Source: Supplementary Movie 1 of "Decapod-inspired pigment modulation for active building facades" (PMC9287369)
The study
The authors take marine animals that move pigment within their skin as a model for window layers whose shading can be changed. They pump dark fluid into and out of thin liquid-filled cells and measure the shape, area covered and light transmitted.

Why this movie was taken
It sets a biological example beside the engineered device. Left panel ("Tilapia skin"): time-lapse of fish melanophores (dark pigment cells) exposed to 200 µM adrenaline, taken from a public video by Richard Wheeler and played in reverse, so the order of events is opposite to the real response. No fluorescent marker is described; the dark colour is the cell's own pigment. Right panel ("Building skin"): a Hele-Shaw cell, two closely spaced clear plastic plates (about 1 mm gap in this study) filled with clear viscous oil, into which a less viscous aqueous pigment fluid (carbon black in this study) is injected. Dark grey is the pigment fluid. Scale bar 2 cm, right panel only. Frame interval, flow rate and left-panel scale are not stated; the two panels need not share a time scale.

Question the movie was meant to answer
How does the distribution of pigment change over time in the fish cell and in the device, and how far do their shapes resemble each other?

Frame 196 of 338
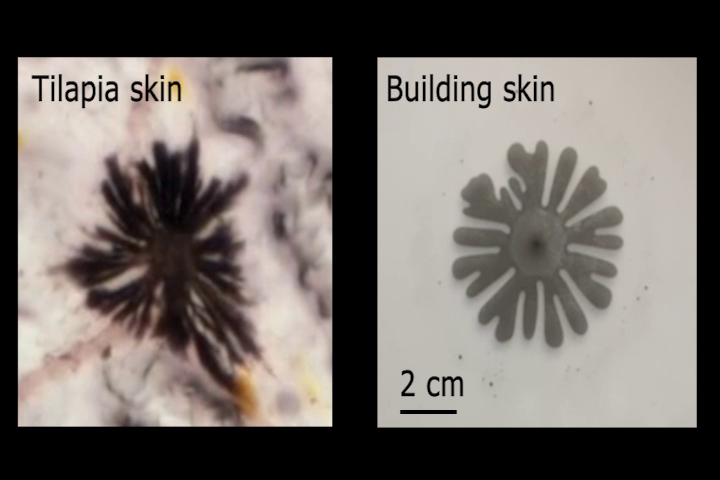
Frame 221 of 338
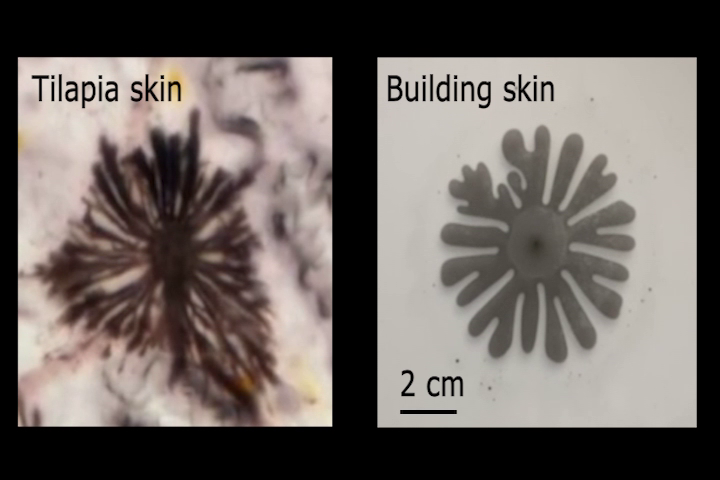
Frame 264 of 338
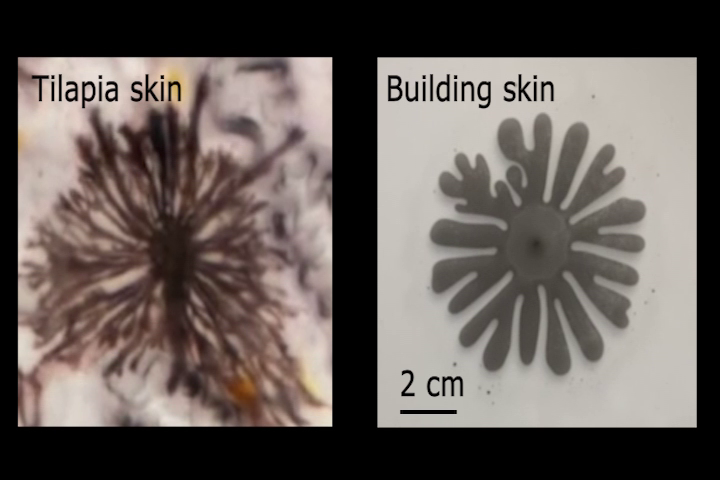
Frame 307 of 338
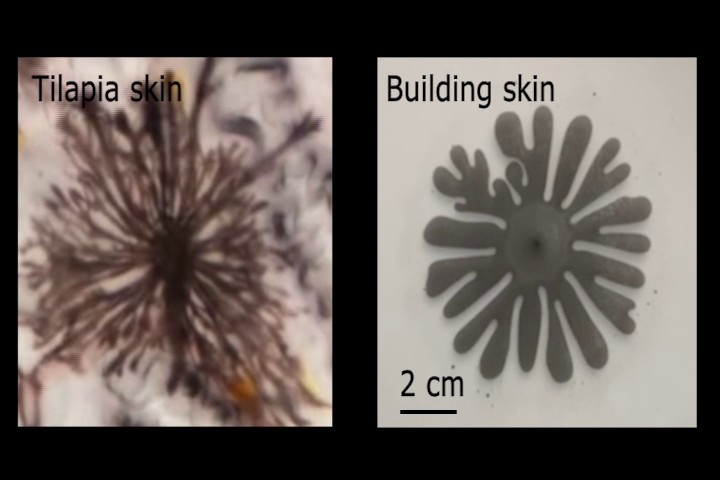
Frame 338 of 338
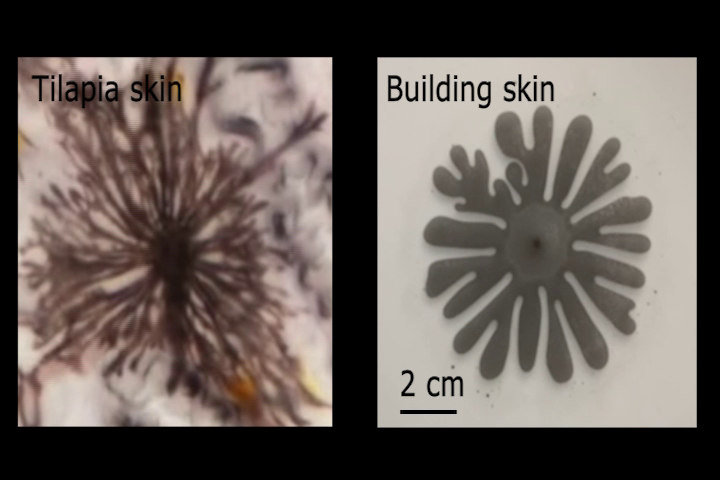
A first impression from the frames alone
Aggregation starts sector by sector, in a stagger that seems to cross cell boundaries. Frames: from 338 back to about 264, pigment changes mainly in the upper arms and at the upper-left edge, while the left and lower arms and the lower-left neighbour barely move until later in real order. Inference: one cell appears to host different transport states in different arms, which would need cAMP or motor control to stay local for a while. Neighbour timing that follows position favours an adrenaline front arriving from the upper side. The upper likely capillary also runs toward this sector, so tissue access could differ there. Intrinsic differences between arms remain possible.

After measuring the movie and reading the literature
Fish pigment cell responds one side first
In one fish pigment cell given adrenaline, pigment in the arms on one side began to withdraw before pigment in the other arms; the drug may have reached that side first, but one film of one cell cannot rule out built-in differences between arms.

What would settle the cause cannot be run here: no reversed flow, tracer, reporter or second cell. One prediction I could test failed. If the dose were rising over the early arms they should speed up, but only 5 of 10 upper sectors did.

What is seen is firmer. The left panel is a tilapia melanophore drawing pigment inwards under adrenaline, played in reverse, so the response starts at frame 338. Its arms do not start together. Ten of 10 upper sectors begin to clear before all 16 left and lower sectors, or 9 of 10 by a second measure; the median gap is 39 frames, though the smallest is 4. Between frames 338 and 252 the upper sector changes by 32 grey levels, the left, lower and right by 3 to 6, much of that compression refresh. The late arms later move strongly, so the method can see them. The true start of the upper arms is cut off by the end of the film.

Static tissue stays in register, the 250/251 refresh hides no motion, and the order survives leaving out arms near the field edge. One clearing centre suggests a single cell.

The order of tips follows height in the image. Two usable neighbouring sites agree: upper-left half cleared at 324, lower-left at 218. Drug arriving first from above is my best explanation, at about 50%. Against it, a plane front explains only half of tip timing, the upper-left neighbour is 57 frames earlier than that plane predicts, and pigment beside the lower-left vessel changes weakly early. By sectors, 4 of 71 rearrangements give as strong a height order for one measure and 7 for another. Late sectors move faster, but this fits slower upper arms as well as a higher dose. Differences between arms are a close rival, at about 33%.

So the first reader's observation is confirmed and the interpretation partly supported. Opposite transport states coexist in this cell; local cAMP or motor control, and capillary access, are untested.

The paper's text, Figures 1 and 2 and its supplements do not report it. The two other movies opened show devices. The nearest paper I opened, PMC6433852, reports epinephrine-driven aggregation in single zebrafish melanophores; what is left is the order among arms. Local responses of arms are classical from memory, which I could not check. Reversing perfusion with a tracer over one cell would decide.

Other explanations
1. Intrinsic or tissue-access differences between arms (depth, covering tissue, innervation, receptors, nearby capillary-like strand). About 33%. For: upper arms stay slow (mean 0.49, 0.52, 0.53 px/frame over three 20-frame spans, against 0.89, 0.97, 0.75 in left/lower arms); patchy order in the top; half the variance not explained by a plane. Against: the two usable neighbours follow the same order. Cannot be separated from drug arrival without reversing the flow.

2. Signal starts on one side and spreads inside the cell under uniform drug. About 9%. For: graded onset around the cell. Against: does not explain the neighbours; no reporter.

3. Geometry only: pigment entering from beyond the field, or long arms, makes visible lower arms look still. About 5%. For: lower-right arms leave the field; tip radius adds some fit. Against: order survives excluding tips near the edge, and fully visible right-hand tips are late, about 223-259.

4. Artefact (codec, drift, splice, reversal). About 2%. Against: stable tissue, about sixfold to tenfold sector contrast at the same time, no hidden motion released.

5. Two overlapping cells. About 1-5%, not exclusive. Against: a single clearing centre.

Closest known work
Nearest opened: PMC6433852 (passages). Same: epinephrine makes melanosomes aggregate to the centre of a single fish melanophore. Differs: cultured zebrafish cells, forces on single granules, no order among arms in the passages read. Left as new: the arm-by-arm start order in one tilapia cell.

PMC9813866 (passages opened): carp and koi scales in 100 nM-100 uM adrenaline or noradrenaline, photographed before and after 12 min. Same: adrenaline on scale melanophores. Differs: endpoint area, no within-cell timing.

PMC13465509 (passages opened): tilapia adcy5 mutants with constitutively aggregated pigment, partly rescued by cAMP. Same: tilapia, cAMP control. Differs: whole-cell state.

PMC3734035 (one passage opened): tilapia chromatophore light responses; names catecholamines and cAMP as regulators. No passage on arms responding separately was returned.

From memory only, untested: classical work on local stimulation and severed arms shows arms can respond on their own. Ten searches were used or nearly so and returned no open paper on arm-by-arm onset.

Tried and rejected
Rising dose seen as acceleration of early arms: not supported, 5 of 10 upper sectors. Codec freezing: rejected. Drift: top-right patch stable; the large right-hand patch gave meaningless 80 px matches at frames 1-171 and was discarded. Sector length as driver of onset: rho 0.06, though tip radius adds some fit. Field clipping as sole cause: rejected. Pure plane front: about half the variance. First-change map: dropped as a front measure, because mid-arm change reflects pigment arriving from tips. Lower-left vessel-side patch: not used as neighbour timing because the strand beside it shifts, but its early change is reported as counter-evidence. Capillary delivery: not testable.

